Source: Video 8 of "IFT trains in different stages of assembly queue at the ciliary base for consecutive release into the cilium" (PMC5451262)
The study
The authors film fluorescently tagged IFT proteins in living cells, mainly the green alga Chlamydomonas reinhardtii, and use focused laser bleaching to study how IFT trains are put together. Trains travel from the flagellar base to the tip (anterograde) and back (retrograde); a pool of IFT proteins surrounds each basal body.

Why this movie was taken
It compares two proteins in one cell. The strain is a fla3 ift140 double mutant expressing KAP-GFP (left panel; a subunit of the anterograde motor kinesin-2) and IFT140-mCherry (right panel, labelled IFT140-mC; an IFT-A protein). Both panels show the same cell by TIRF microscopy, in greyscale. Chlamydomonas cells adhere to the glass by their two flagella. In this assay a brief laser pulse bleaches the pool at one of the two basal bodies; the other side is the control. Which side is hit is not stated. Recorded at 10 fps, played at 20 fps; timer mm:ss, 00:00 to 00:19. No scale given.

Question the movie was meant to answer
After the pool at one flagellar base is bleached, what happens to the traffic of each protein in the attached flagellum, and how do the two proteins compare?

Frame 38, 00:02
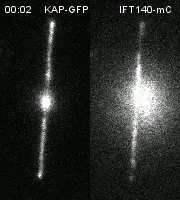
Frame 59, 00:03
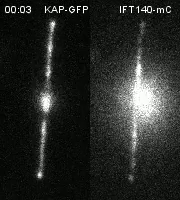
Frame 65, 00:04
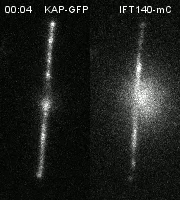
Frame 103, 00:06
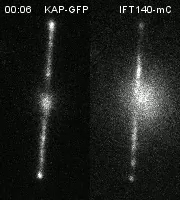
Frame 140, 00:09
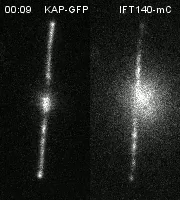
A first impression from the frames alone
Both flagella appear to have a stall site at about the same distance from the base. Seen: a KAP spot parks about a third of the way out in the bleached flagellum from about 2 to 13.7 s. In the control flagellum a train carrying both proteins parks at roughly the matching distance from about 16 to 18 s, and KAP spots are seen there in earlier sampled frames too. In both flagella this is where the thin KAP stretch outside the base ends. Inference: it may be where the flagellum touches down on the glass, so membrane cargo there sticks and loads the trains, or a structural boundary in the axoneme. An optical explanation is also possible, since signal rises where the flagellum enters the TIRF field.

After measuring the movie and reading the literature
Motor protein lingers at two uneven flagellar spots
In one algal cell a motor protein lingers for seconds near the point where each of its two flagella brightens on the glass, but the spots are not equally far from the base, other stalls occur elsewhere, and contact with the glass as the cause is untested.

The test that would decide this, pauses against an image of glass contact or in unattached flagella, cannot be run on this file. What follows is one cell with two flagella.

Kymograms made after removing duplicate frames show KAP, a kinesin-2 subunit, truly lingering. In the bleached upper flagellum a spot at y=73.6 is present from the start until about 13.4 s; it dims after the laser, grows as traffic resumes, then leaves. In the control flagellum KAP lingers briefly and repeatedly at y=120-122, and at 16.4-18 s IFT140 brightens with it.

The 'same distance' part fails: 25 px from one pool, 16 px from the other. It is also not one shared site. The main upper IFT140 accumulation lies about 6 px further out, IFT140 sits still at several other places, and lower KAP lingers elsewhere too.

In both flagella the KAP spot lies 2-4 px beyond the place where the flagellum brightens. That fits touchdown better than a boundary at fixed distance. The spot is not merely the step, because it disappears while the step remains. But the evidence that the edge is touchdown is weak: the broadening first measured was mostly pool halo, and a width from fluctuating light rises only modestly, no more than it varies in a dim flat stretch.

Trains also appear slow in the inner part. With tracks scoring above shuffled data, KAP is slower inside in 8 of 9, but outward IFT140 in only 5 of 9. Returning IFT140 slows in 4 of 4, which a tilted flagellum predicts. I therefore do not claim a two-fold brake. Real slowing or stalling by adhesion or obstruction gets about 40%, tilt and optics 33%, ordinary scattered pauses 22%.

No other movie repeats it clearly (0 of 3 opened). In Video 7, 3 of 6 above-null KAP tracks are slower inside, its KAP patches are faint, and NG-IFT54 bands are scattered.

Figure 7B shows unannotated IFT140 bands and KAP tracks bending at a step; the text mentions stationary IFT but maps no site. Figure 5's KAP kymogram shows no obvious patch; Figure 7 supplement 1 is a pool model. Stops through surface adhesion are known (Shih 2013). What is left is a small new case of a known kind, with its cause untested.

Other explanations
1. Tilt and optics explain the slow zone and help make the edge look like a stop: about 33%. For: slowing in both directions, brightness step, some widening. Against: 0.9 vs 2.2 px/frame would need about 65 degrees of tilt; slowing reaches into a stretch of flat width and brightness; the spot goes while the step remains.
2. Ordinary pauses or stationary IFT with no preferred site: about 22%. For: IFT140 ridges at many positions here, scattered NG-IFT54 bands, adhesion pauses are known, only 2 flagella. Against: KAP ridges recur near the edge in both.
3. Structural boundary at a fixed distance: about 4%. For: the two flagella have roughly similar speed-distance curves, and the faint Video 7 patches are symmetric. Against: 25 vs 16 px here and about 37 px in Video 7.
4. Channel offset, duplicate frames or autofluorescence: about 1%. Duplicates removed, channels registered, KAP background low.

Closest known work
PMC3679542 (Shih 2013, opened) is nearest: trains in glass-adhered flagella pause through surface adhesion of membrane cargo; anterograde pauses are rare (about 0.02 per s); paused trains can accumulate. Same: stops in adhered flagella. Left as new: KAP lingering near the inner edge of the in-view stretch, in 2 flagella of 1 cell.
PMC5662288 (Chien 2017, opened): KAP moves outward and diffuses back; pauses before the tip very rare. No proximal KAP accumulation in the passages read.
PMC11770126 (2025, opened): stop-and-go trains when opposing trains cross in VashL mutants; wild type mostly uninterrupted. Different cause, no link to glass.
PMC5451262 (source, opened): stationary IFT mentioned, not mapped.
PMC11148470 (only the search opening seen): IFT speed and mechanical perturbation in Leishmania.

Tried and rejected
Static width as proof of touchdown: largely pool halo once fluctuating light was used. A two-fold slow zone in both channels: windowed fits suggested it, but per-train IFT140 was only 5 of 9, so the claim is narrowed to KAP. All tracks, including those no better than shuffled: KAP slower inside in 9/12 upper and 8/12 lower, IFT140 anterograde 6/12 and 10/12, retrograde 8/11 and 7/11; Video 7 KAP 3/11 left and 4/7 right, NG-IFT54 left 6/12 anterograde and 4/9 retrograde. Above-null Video 7 NG-IFT54 left: 3 of 4 anterograde slightly slower inside, 0 of 3 retrograde. Some KAP tracks cross in a jump (24 px/frame), a tracker error kept in the counts. Retrograde windowed speeds ran to the search limit and are not used. Pixel scale is not given. Video 1 glides, so its bands were judged by eye.

